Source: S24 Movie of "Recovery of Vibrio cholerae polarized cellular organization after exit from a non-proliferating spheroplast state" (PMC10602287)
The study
V. cholerae, normally a curved rod, becomes a non-proliferating spherical cell (spheroplast) in L-arabinose. The authors wash out L-arabinose and use live fluorescence video-microscopy to follow cell shape, cell-wall and division proteins, and the two chromosomes (Chr1 and Chr2) afterwards.

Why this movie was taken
It is part of the chromosome section. The N16961-derived strain EGV72 makes YGFP-ParB1 (green) from a leaky lac promoter at an ectopic site, in addition to the wild-type gene. ParB1 binds sites next to oriC1, the Chr1 replication origin, so green foci serve as a proxy for oriC1 copies. No drug is stated for this movie. Cells are in M9 minimal medium at 30°C, on an agarose pad by the standard method. Panels, judged from the frames: left, bright-field (reconstructed from a focal stack); middle, green fluorescence (single focal plane); right, apparently their overlay, with a blue background. One frame every 5 min, 110 frames. No clock or scale bar is visible in the frames supplied.

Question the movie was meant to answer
Where is the ParB1 signal, and how do its distribution and any foci change, relative to cell shape, after L-arabinose removal?

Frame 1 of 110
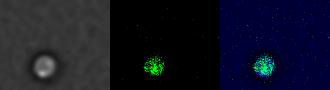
This cell is a *V. cholerae* spheroplast just entering the recorded recovery: a lone, nearly perfect sphere in bright-field, as expected when the peptidoglycan wall no longer imposes a curved rod and turgor and membrane tension round the cell up. To become a rod it must rebuild a shape-bearing wall, re-establish an axis and poles, and coordinate growth and division with two chromosomes.

The reporter follows Chr1. In rods, ParB1 loads at parS sites near oriC1 and spreads along the flanking DNA, concentrating into a focus. ParA1 and the polar anchor HubP help hold one origin at the old pole and carry its duplicated sister toward the new one. A sphere has no obvious poles, so the movie asks how origins are organised without that geometry and what happens as shape returns.

At present YGFP-ParB1 fills most of the cell body, somewhat denser in the central and lower part, without a discrete focus that I could count as an origin. Its fine grain is probably noise in a weak, contrast-stretched signal rather than many origins. ParB1 may be mostly unbound or spread over the nucleoid, or foci may lie outside this single focal plane; absence of foci does not show absence of Chr1.

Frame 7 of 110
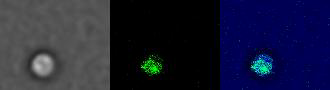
Over these 30 minutes the spheroplast is still in a lag: it stays round, with no clear growth, protrusion or constriction. Removing L-arabinose has not yet given it a visible axis. It may be restoring metabolism and wall-precursor supply before wall synthesis can change its shape, but this movie reports neither.

Inside the sphere, YGFP-ParB1 is becoming less even. A denser patch sits toward the lower edge from about frame 3 and persists, while a second one at the left edge is clearest in frames 5 and 6 and weaker by frame 7, when the upper part of the cell is also dimmer. The lasting patch could be ParB1 gathering around one or more oriC1 copies, or a nucleoid occupying only part of the cell. Cell rotation or nucleoid movement through the single focal plane could also produce it. The patches are too broad and grainy to count as origins, so they do not show replication or segregation.

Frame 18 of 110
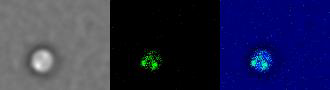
The spheroplast is still in its lag almost an hour later, round and about the same size, while its ParB1 is intermittently concentrated at two sites. YGFP-ParB1 forms a left-edge patch and a lower-right patch at frame 9, mainly a compact left-edge spot at frame 11 and one broad lower patch at frame 13. It is more diffuse at frame 14, and by frame 18 the two patches stand apart again over a weaker background.

Their return makes pure noise less likely for the left-edge patch I called transient. The simplest guess is at least two ParB1-bound oriC1 regions, each possibly holding several copies, drifting or rotating through the single focal plane. Because a pair was already visible at frame 9, frame 18 need not mark new replication, and the back-and-forth pattern shows no steady segregation. Losing the rod shape need not mean losing the poles' landmarks: in another recovering spheroplast of this study, HubP stays clustered at one side of the sphere. If that holds here, the wandering patches suggest that origins are only loosely held by the landmark, or that the cell rolls.

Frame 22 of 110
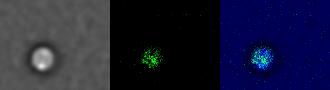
The spheroplast remains in its lag, round and unchanged in size, and its ParB1-marked regions still have no stable arrangement. YGFP-ParB1 keeps left-edge and lower patches through frame 19, broadens mainly below at frame 20, and forms a compact left-edge spot at frame 21. By frame 22 that spot is gone, leaving one modest concentration near the lower centre.

Losing the spot within 5 minutes probably means that an oriC1 region left the single focal plane, rather than that the DNA or ParB1 was lost. A refractile spot in the cell body also shifts from lower left to bottom by frame 22, so the whole sphere may have rolled slightly, though a focus change could mimic this. The two-region guess therefore survives, but going from two patches to one is not evidence of origin fusion, nor does their movement show directed, ParA1-driven segregation.

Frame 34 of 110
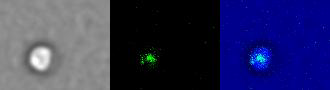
The spheroplast now keeps its ParB1 at two recurring sites for much of this hour, probably two separate oriC1 regions. The left-edge spot is back by frame 24, which supports my guess that it had only left the focal plane. It stays with a lower or lower-right partner through frame 32, clearest at frame 26. They stand out partly because the diffuse YGFP-ParB1 fades by more than half between frames 22 and 33, through bleaching, less reporter or more of it bound; each could still contain several unresolved origins.

By frame 34 the main YGFP-ParB1 concentration lies near the cell centre and the left one is faint. The lower region may have moved inward with the nucleoid, or the cell may have rolled; fusion or replication cannot be inferred. The separation is not widening steadily, so directed segregation remains unsupported.

The dense body becomes slightly less circular at frames 32 to 34, its right side straightening. A faint pale zone beyond that side keeps its outer limit, so this is probably the cytoplasm flattening against a pocket of swollen periplasm inside a still-round outer membrane. In antibiotic-induced *V. cholerae* spheres the periplasm likewise condenses into one compartment that pushes the cytoplasm aside (PMC4401780).

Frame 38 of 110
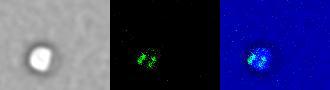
The spheroplast now shows at least three ParB1-rich regions in one plane, so my two-region guess was probably too low. YGFP-ParB1 resolves into two neighbouring left-side patches and a central one at frame 35, collapses to mainly one patch left of centre at frame 36, and separates again at frame 37. By frame 38 an elongated left patch, perhaps two unresolved ones, faces two weaker patches on the right and lower right.

The cell probably holds several oriC1 copies. They could come from new replication or have been there all along, moving through the single focal plane; the drop to one patch and recovery within 10 minutes favours movement or focus for at least part of the change. No steady separation points to ParA1-driven segregation.

The flat face of the cytoplasm has persisted since about frame 32 and now meets the top at a blunt corner, while the pale zone beyond it stays rounded. The outer membrane is therefore probably still round, and the cytoplasm is reshaping its boundary with a periplasmic pocket. In another recovering spheroplast of this study, a periplasmic marker fills the space beyond just such a flat face. The cell has not clearly elongated or set an axis.

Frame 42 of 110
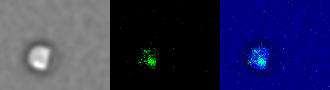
The spheroplast's cytoplasm is fixing an asymmetric shape while its ParB1-marked regions keep rearranging inside it. The flat right side and upper-right corner stay in place through all 20 minutes, and the corner looks a little sharper by frame 42. The flat face probably still borders the periplasmic pocket, and a sharpening corner would be cytoplasm beginning to extend along the pocket's edge, perhaps as the inner membrane is drawn back toward the outer one. The cell has not clearly enlarged or elongated.

YGFP-ParB1 resolves the elongated left patch into two at frame 39, supporting the idea that it held two regions. The main signal is then low and central at frame 40, an upper-right patch joins it at frame 41, and by frame 42 one broad concentration dominates right of centre, with weak upper and left remnants. Because the corner does not turn with these patches, whole-cell rolling is a poorer explanation than nucleoid movement within the cell or focus drift. Probably several oriC1 copies are present, but no patch consistently occupies the corner or moves steadily away from another, so neither polar anchoring nor directed segregation is evident.

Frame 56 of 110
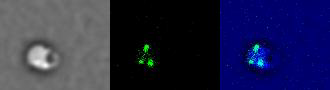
The spheroplast's cytoplasm is engulfing a swollen pocket of its own periplasm. The flat face turns concave by frames 44 to 47, and the cytoplasm then reaches round the pocket in two lobes through frame 52, until by frame 56 a round dark space sits inside a thin rim. Bright-field contrast follows refractive index, so the space is dilute. The periplasm is unlabelled here, but in other recovering spheroplasts of this study a periplasmic fluorophore fills a space that forms in the same way, first beyond a flat face, then in a notch, then in a round inclusion. Rebuilding of wall that draws the two membranes together may drive the engulfment, though neither is reported here.

YGFP-ParB1 stays out of this space, as expected outside the cytoplasm. In the cytoplasm it becomes more compact: an upper focus persists from frame 49, with lower-right and weaker left partners. A fourth, between the lower-right focus and the pocket, joins them at frames 51, 52, 54 and 55, but only three are clear at frame 56. At least four oriC1 regions are probably present, one slipping in and out of focus. Their spacing does not widen steadily, so replication and directed segregation remain unproven.

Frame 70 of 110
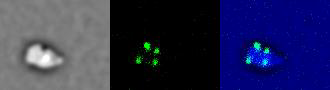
The spheroplast completes its engulfment of the periplasmic pocket and gains its first clear long axis. Dense material thickens on the pocket's far side into a small knob by frame 58, then a tapered tip, so cytoplasm now surrounds the pocket in this view. The pocket stays dark through frame 63, shrinks at frame 65 and has nearly filled by frame 68. Its fluid was probably redistributed as the inner membrane moved outward; in another spheroplast of this study, the periplasmic marker spreads into a thin layer along the cell surface as the inclusion disappears. A separate dip in the upper surface, visible beside the open pocket by about frame 57, deepens into a dark notch. Because the two coexist, the notch is not what is left of the pocket; it is probably a cleft in the cell surface as local growth raises lobes on either side.

The fourth YGFP-ParB1 focus, glimpsed before frame 56, returns beside the lower-right one at frames 57 and 58 and is clear by frame 61. The pair lies about half as far apart again at frames 64 to 68, but closes up partly by frames 69 and 70. Sister oriC1 separation is possible, but reshaping around the filling pocket or focus could explain it. By frame 70 four foci occupy the main body, so at least four oriC1 regions are probably present, but none has entered the tip.

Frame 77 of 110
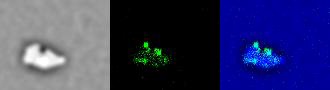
The spheroplast is now elongating along the axis it set: over 35 minutes the cell lengthens by roughly a tenth or slightly more, and its narrow tip fills out and merges smoothly with the body. This slow, directional change suggests real growth with a wall beginning to constrain shape, though no wall marker is present. The engulfed pocket leaves no visible trace. The notch in the upper surface instead deepens while the cytoplasm stays continuous beneath it, so the cell is probably growing as two lobes on either side of a cleft.

Chr1 origins are spreading along this axis. The lower-right YGFP-ParB1 focus shifts toward the tip from frame 73, and by frame 77 weak signal reaches the tip's base, while two brighter foci flank the notch. Other foci lengthen or briefly look double (lower left at frame 72, upper at frame 75, upper right at frame 76), which could be sister oriC1 copies just separating, but none stays resolved. The hazier signal at frames 76 and 77 probably reflects foci leaving the focal plane or more unbound reporter, so fewer clear foci does not mean fewer origins.

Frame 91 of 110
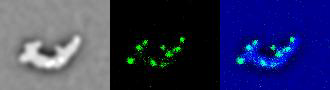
The spheroplast has now committed to outgrowth, and its Chr1 origins are multiplying and spreading as it elongates. Over these 70 minutes the tapered tip becomes a curving arm of nearly even width, and the cell lengthens by roughly half. That constant width suggests a rebuilt, rod-shaping wall, while the bulky opposite side sprouts short lobes, as if several growth sites compete. No division is evident.

YGFP-ParB1 rises from about four clear foci to roughly nine. The upper-left focus doubles by frame 79 and is two by frame 84, though the pair merges again at frame 89. Rising numbers in a growing cell now favour oriC1 replication and sister separation, although thinning could also bring more foci into focus. One focus holds the lower-left lobe from about frame 83, and another lies at or just behind the arm's tip from frames 87 to 91. Origins may be regaining polar positions, possibly through HubP and ParA1, neither of which is seen here.

The surface cleft widens into an open bay as the arm and the lobes grow away from each other, which fits a gap outside the cell rather than an internal compartment.

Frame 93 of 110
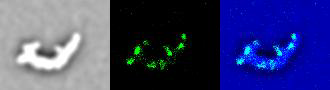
The cell holds its new branched layout over these 10 minutes, with about eight or nine Chr1 origin regions spread through the body, lobes and arm. The lower-left lobe and the arm extend only slightly, and no constriction or division appears.

Most YGFP-ParB1 foci keep their neighbours and order, unlike the shifting patches of the sphere. Narrow, wall-shaped segments probably confine the nucleoid and give ParA1-based positioning an axis, though neither the wall nor ParA1 is labelled. The tip focus blurs at frame 92 but is compact again just behind the tip at frame 93, which supports stable polar placement and points to focus drift. The mid-arm focus ends slightly farther from the one at the arm's base, by an amount that growth or jitter could explain.

The separate focus in the short lobe right of the bay fades, while the arm-base focus becomes elongated toward it. This could be two close oriC1 regions, not a lost copy, and nothing here shows new replication.

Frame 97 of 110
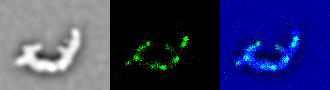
The outgrowing cell keeps extending its arm while its Chr1 origins spread through the branched body, with at least ten ParB1-marked regions resolved at once by frame 96. The arm's outer part lengthens modestly and bends more upright. A small bump on its inner side, clear only at frame 97, may be another branch site. No constriction appears.

The left-body YGFP-ParB1 focus becomes two at frame 94, and the pair stays distinct through frame 96. By frame 97 signal from the upper member stretches toward the upper-left lobe, whose own focus is brighter. This is plausible sister oriC1 separation, though focus drift could reveal an existing pair. The inner-lobe focus stands clear of the arm-base focus at frame 96, supporting my guess of two regions there.

The two arm foci nearly merge at frame 95, separate at frame 96 and lie close together at frame 97, with the tip extending beyond them. Polar placement therefore looks less stable than I suggested, perhaps because origins lag tip growth.

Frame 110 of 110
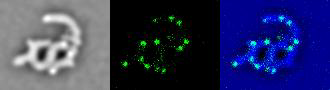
The outgrowing cell has started dividing, so it is proliferating again. A nick opens in the body beneath the bay at frames 99 to 100, and the two sides are offset by frame 102. By frame 103 the body has split there, and the two new ends slide past each other as growth drives one up through the bay, almost enclosing the space beside the upper lobe by the end. A second narrowing at the arm's base, from about frame 106, is probably another division site. Cytokinesis has therefore returned, presumably through FtsZ and septal wall synthesis, neither labelled here. The short lobes and the bump on the arm remain, so division has not yet resolved the branches.

The arm lengthens by roughly half or a little more and curls at nearly constant width, as a curved rod would. YGFP-ParB1 spaces several foci along it, and one reaches its tip by frame 99 and stays nearby, though weak later, so polar placement is firmer than I last suggested. The lower-left lobe also keeps its focus, while the end entering the bay has no clear one. About ten or more oriC1 regions remain, now shared between at least two cells, some still branched.

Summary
Rebuilding a rod from a wall-compromised sphere requires *V. cholerae* to regain a shape-bearing wall, an axis, poles and division sites while it distributes its Chr1 origins. This spheroplast's dense body stayed nearly round for about 2.5 h (frames 1-32), with diffuse or patchy YGFP-ParB1. One face of the cytoplasm then flattened and turned concave (frames 32-47), and the cytoplasm wrapped round a dark, ParB1-free space, enclosed by 4.6 h (frame 56). That space is probably swollen periplasm, because a periplasmic marker fills the same structure in other spheroplasts of this study. It had nearly filled by 5.6 h (frame 68), as a tapered extension appeared (from frame 58) and gave the cell an axis. A separate surface notch, visible by about frame 57, deepened and widened into an open bay between lobes. By 7.5 h (frame 91) the extension was an arm of nearly even width on a lobed, branched body, with roughly nine foci. The body split at about 8.5 h (frame 103), and a second narrowing followed. At 9.1 h the arm was curved and ten or more foci were spread through the branched cells. Periplasm, wall, ParA1, HubP and FtsZ were not labelled, so their roles are inferred.

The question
The movie answers partly. ParB1 starts spread through most of the sphere (frame 1), forms shifting patches (frames 9-42), then compact foci (frames 49-56). The diffuse signal falls by roughly three quarters between frames 10 and 33, which helps the patches stand out. Clear foci number three or four at frames 51-61, about nine by frame 91 and ten or more by frames 96-110. As shape returns, foci spread along the arm and into lobes, some near tips (frames 87-91, 99-110). The distribution and its relation to shape are therefore clear late on. Early origin number is not, because the signal is weak and imaged in one focal plane. Rising numbers favour oriC1 replication and segregation, but few sister separations can be followed. This is one cell, without a rod control.

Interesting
First, compact foci precede the long axis. ParB1 loading or nucleoid organisation may recover before rod shape, or a fading diffuse signal may simply reveal existing foci. Another spheroplast of this study shows several oriC1 foci from its first frame. Confidence is moderate for the order and low for the cause. Z-stacks with a parS-independent oriC1 tag and a DNA stain would test this.

Second, the cell first engulfs a pocket of its periplasm and then branches around a different, open cleft. Engulfment may bring the inner membrane back against the outer one before rod growth, and the new axis points through the engulfed pocket. Confidence is high that the pocket and the bay are distinct, moderate that the pocket is periplasm and low that it sets the axis. Inner- and outer-membrane markers with a periplasmic fluorophore, followed in many cells, would test this.

Third, several lobes grow at once, and some keep a ParB1 focus near their tip. Competing wall-growth sites may act as new poles that recruit origins, or origins may simply fill whatever space grows. In another spheroplast HubP stays at one side throughout early recovery, so old pole landmarks could persist beside new tips. Confidence is high for branching and moderate for polar placement. Fluorescent D-amino acids with labelled HubP and ParB1 in the same cell, and Δ*hubP* or Δ*parA1* strains, would test this.

